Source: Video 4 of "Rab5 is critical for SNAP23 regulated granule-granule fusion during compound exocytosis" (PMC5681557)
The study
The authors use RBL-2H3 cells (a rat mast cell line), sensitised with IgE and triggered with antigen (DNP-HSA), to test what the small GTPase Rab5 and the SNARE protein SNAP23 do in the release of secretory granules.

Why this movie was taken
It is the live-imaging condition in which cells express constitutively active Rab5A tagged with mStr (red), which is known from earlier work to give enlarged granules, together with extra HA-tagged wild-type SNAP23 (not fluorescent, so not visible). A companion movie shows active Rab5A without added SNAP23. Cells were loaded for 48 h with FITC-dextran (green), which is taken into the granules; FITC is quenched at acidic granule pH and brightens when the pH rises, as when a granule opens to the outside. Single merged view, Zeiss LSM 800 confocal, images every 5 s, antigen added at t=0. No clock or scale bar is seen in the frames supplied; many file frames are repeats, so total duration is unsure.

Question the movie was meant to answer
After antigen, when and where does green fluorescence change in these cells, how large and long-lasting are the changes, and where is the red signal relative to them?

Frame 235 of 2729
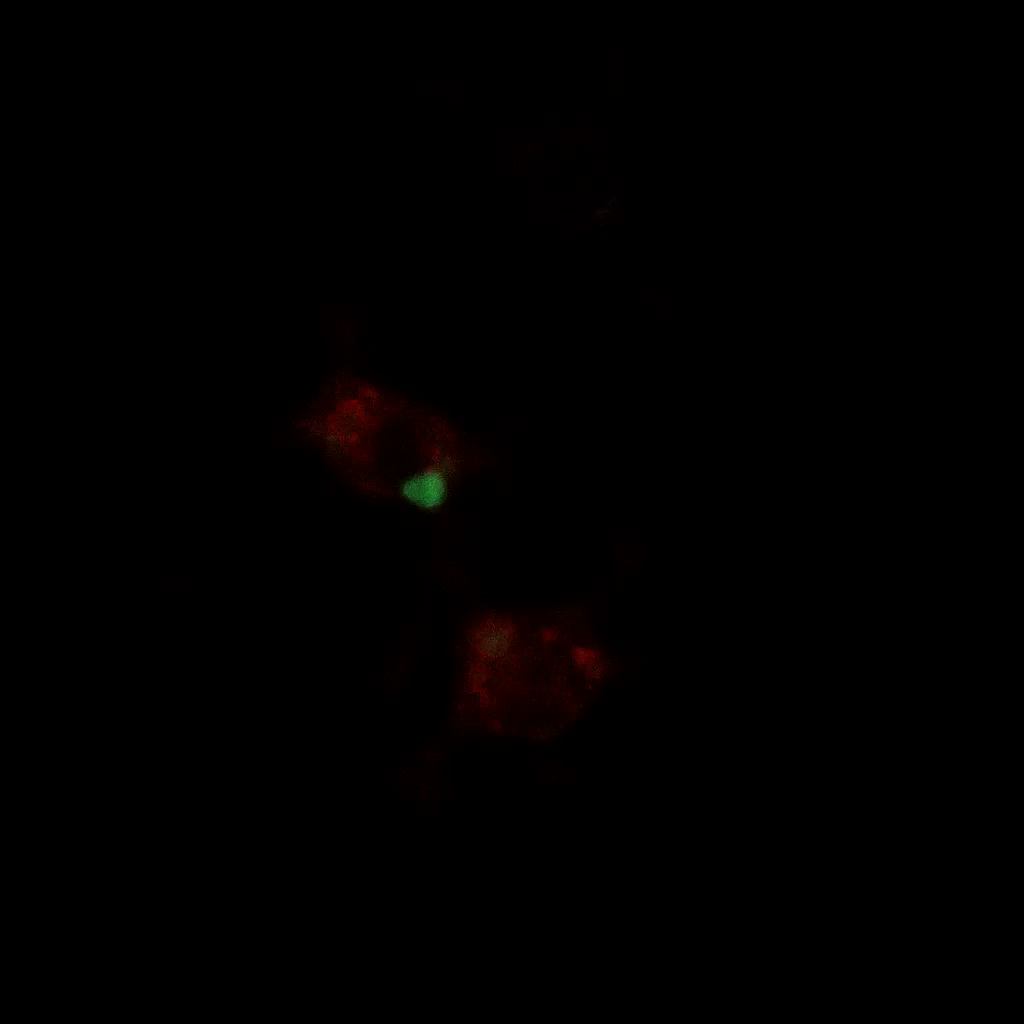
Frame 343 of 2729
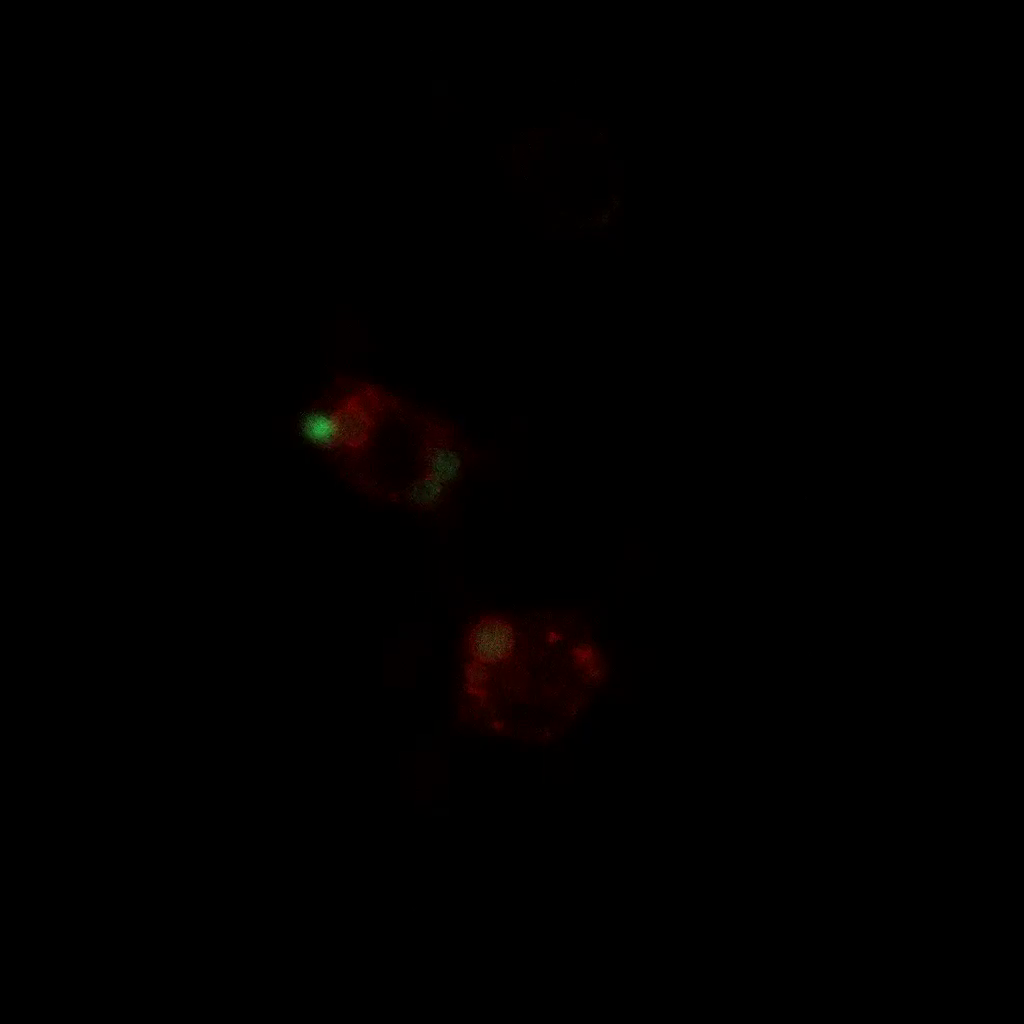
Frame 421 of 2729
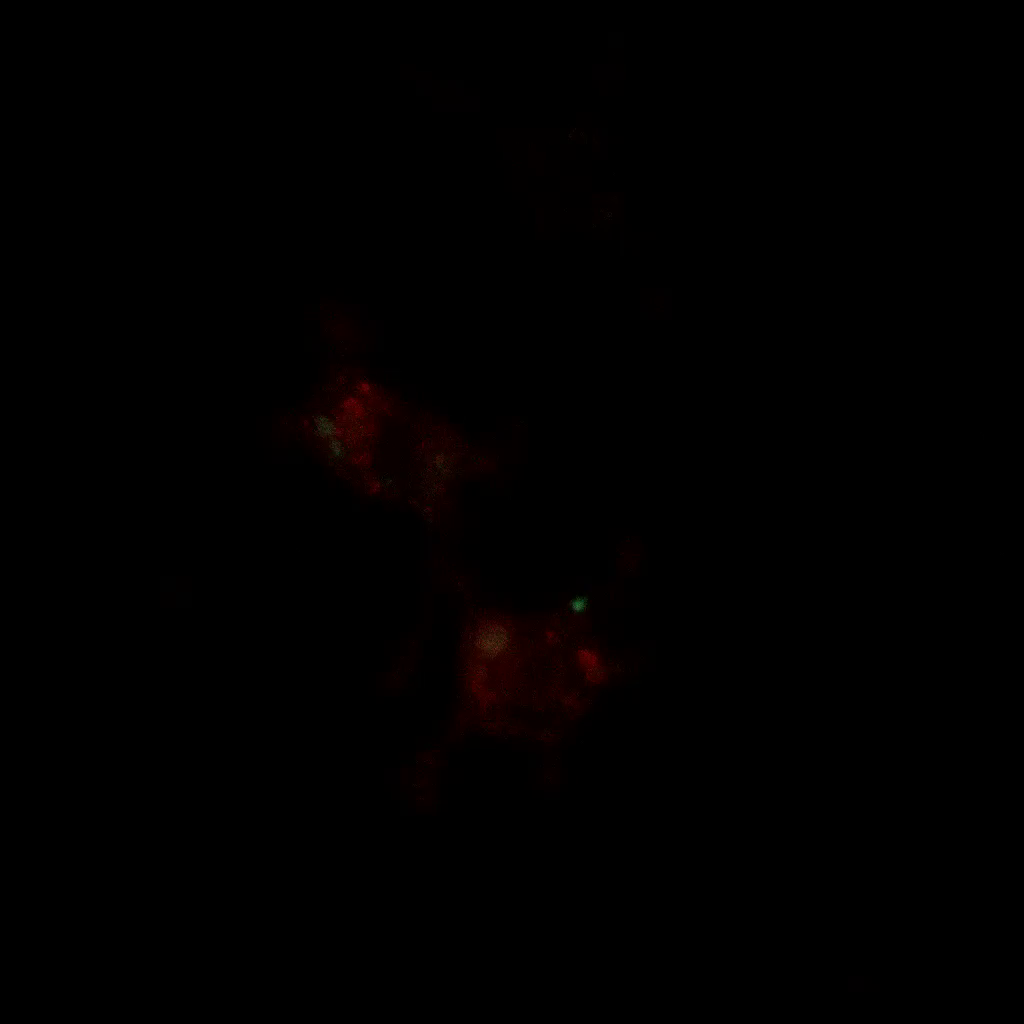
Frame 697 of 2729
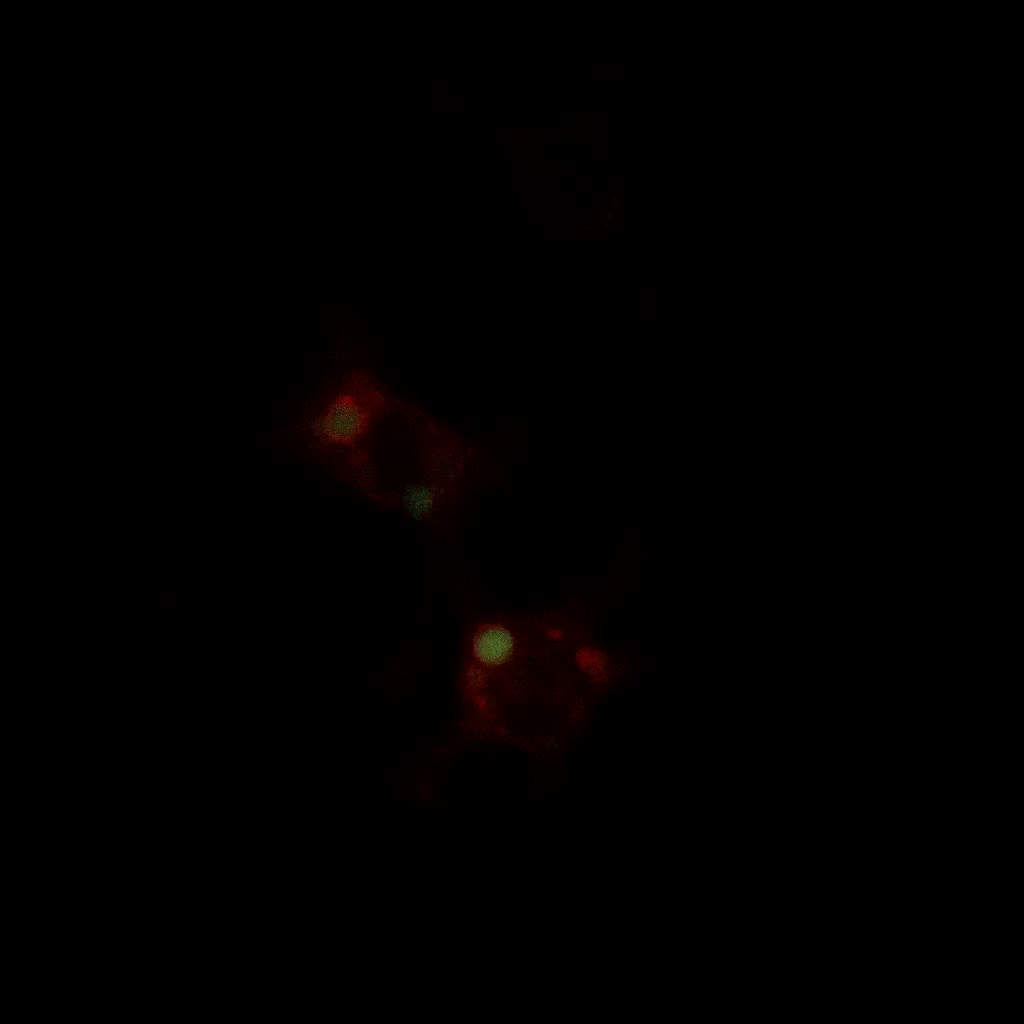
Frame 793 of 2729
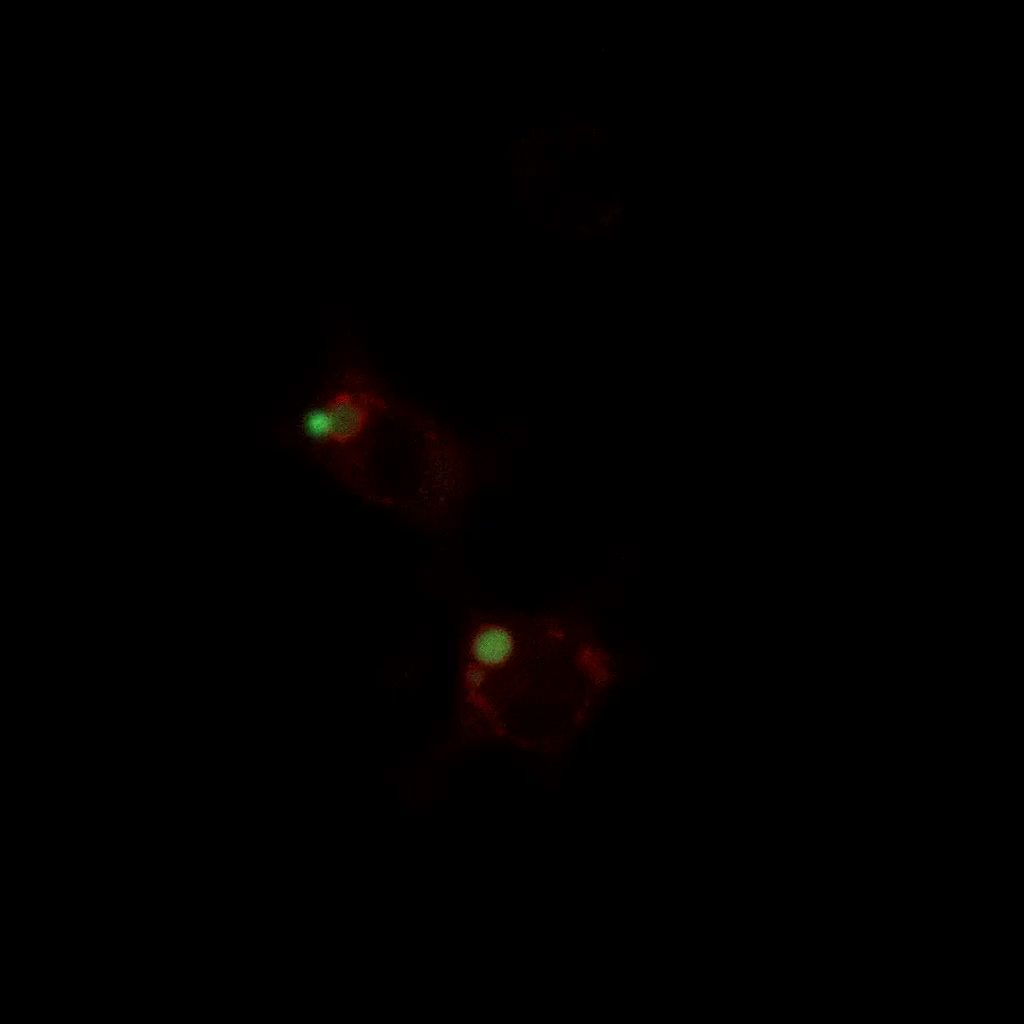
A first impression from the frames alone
One release site, traceable to the first large opening, relights through the movie with falling brightness but similar size. Seen: the first bright body (234) and the later dim ones (467, 623, 697, 934, 1168, 1479, 1557, 1791, 1946-2102, 2258, 2413, 2647) lie at the same anatomical place, following the cell's slow drift. Brightness falls strongly after the first opening, while the later bodies stay broad and similar in size. Established: FITC is quenched when a closed granule reacidifies and recovers when it loses protons. Inference: the first granule may persist as a partly emptied cavity that opens, reseals and reacidifies many times, losing some dextran each time. Recurring antigen-driven calcium rises or cortical waves, both known in RBL cells, could pace the openings. Alternatives are newcomers of similar size, or pH transients in a granule that never opens. Repeated opening of one enlarged granule would be an unusual partial-release mode, and added SNAP23 might favour it.

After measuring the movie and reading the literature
One spot in a mast cell relights repeatedly
In one stimulated mast cell, a round body at nearly the same spot lit up about fourteen more times after a first large flash; this fits one compartment that repeatedly loses and regains its acidity, but neither that it is one compartment nor that it opens to the outside was tested.

The decisive tests are missing: nothing in this movie marks the granule membrane or shows entry from the medium. What follows is one site, in one of two bright cells, in one of three movies examined.

When a mast-cell granule opens, protons escape and its FITC-dextran brightens; if it closes and reacidifies, the glow fades although dextran remains. On the lower margin of the upper cell a round body seems to do this repeatedly. After the first large opening (frame 226-236) I count fourteen more separate flashes, the last at 2581. Twelve of the fourteen start from near darkness. A counter that ignores my track finds 14 dark-bright-dark cycles here and at most five elsewhere in the two cells. Eleven of fifteen rises take 15 file frames or less; four measured slower, probably because of the previous flash's tail. Wherever a fast rise and half-decay were both measured, decay was slower (10 of 10). From frame 1146 on, positions relative to another granule scatter by 1.4 and 2.1 pixels, for bodies mostly 16-24 pixels wide; earlier flashes lack this independent test. Whole-field brightness and other granules follow the flashes only weakly (r 0.04-0.30), so field focus is not the cause; vertical movement of this body alone is untested.

The claim of falling brightness is only partly right. Peaks after the first opening are 17-20, climb to 34-40 at some flashes between 886 and 1266, and decline clearly only afterwards. A field-wide dip around 800-850 confuses the comparison. Intervals are irregular.

The simplest account, at about 40%, is one compartment opening, resealing and reacidifying in place. Against it stand the recovering peaks, the absence of a Rab5 ring at the site between flashes while a neighbour has one, and the breadth of the bodies, since the paper expects kiss-and-run to look small. Newcomers at a hot spot or a lasting cavity (30%) and pH swings in a closed compartment (20%) remain open. Descent from the frame-231 body is unproven: that body was larger and the site was dark by about 430.

The source paper's Fig 6 uses this movie for a different site and pools bursts per cell; I found no mention of this train. If one compartment makes many flashes, burst counts would overstate the granules involved, but that is conditional. Repeated fusion of one large vesicle is known in fly salivary glands, and transient fusion with repeated release is claimed for mast cells in a title I could not read. Neither other movie opened gave a clear match, though many Video 3 sites were not inspected. What is left as new is the long train at one place, not its mechanism.

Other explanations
1) Newcomers docking or emptying at one hot spot, including compound fusion through a lasting cavity (30%). For: no granule marker, recovering amplitudes, no ring between flashes, and the paper's model of a stable pore used by later granules. Against: about 14 bodies of similar size at nearly one place, none seen arriving; the paper counts on average only about 11-23 granules per unstimulated CA Rab5A cell.
2) pH swings in a closed compartment (20%). For: slow brightening without discharge elsewhere in the field; no opening test. Against: rises within 0-15 file frames in 11 of 15 flashes, unlike the slow brightening of those bodies.
3) Focus or vertical movement (5%). For: field-wide dips near 420-430 and 800-850, weak positive correlation with red (0.24-0.30), focus blur in Video 3. Local vertical movement of this body alone was not tested. Against: reference granules do not flash in step; asymmetric time course.
4) Other, including compression or display artefact (5%, artefact below 2%). Known openings at 231, 281 and 787 are detected by the same measures.

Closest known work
Nearest opened: PMC10501449 (passages). Large secretory vesicles in fly salivary glands can fuse, detach and fuse again, or fuse several times before actomyosin arrives. Same: one large vesicle fusing repeatedly. Differs: exocrine fly cell, two or so fusions, content and actin visible, no reacidification readout.
PMC6442490 (opened at passages): mast-cell review of kiss-and-run and cavicapture. Its reference list includes Balseiro-Gomez 2016, titled as transient fusion ensuring granule replenishment and repeated release after IgE; that paper was not found and not read, and could lower novelty further.
PMC5681557 (source, opened): kiss-and-run noted in RBL cells, no repeated flashes from one place.
PMC4133723 (title/abstract only): antigen-driven calcium oscillations in RBL cells. PMC8631473 (abstract only): pores may flicker repeatedly before resealing.
Left as new: a long train (15 flashes) at one place in one mast cell with returns to near-dark between most of them. The mechanism is not new and not shown.

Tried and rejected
Steady or geometric brightness decline from the first opening: not found, peaks recover to 38-40. Regular pacing: not found, CV 0.70. Rab5 arrival with each flash: red rise can be explained by display colour. Rab5 ring between flashes: looked for, not seen. Whole-field focus as cause: not supported. Permissive jump detector: gave hundreds of hits on bright bodies in Video 3 and was dropped; replaced by dark-bright-dark counting, whose top Video 3 site was focus blur. First box-maximum trace was contaminated by the persistent granule. First drift script ran out of memory. Not done: landmark test before frame 1146, rise remeasurement for four flashes, Videos 2, 5, 6.

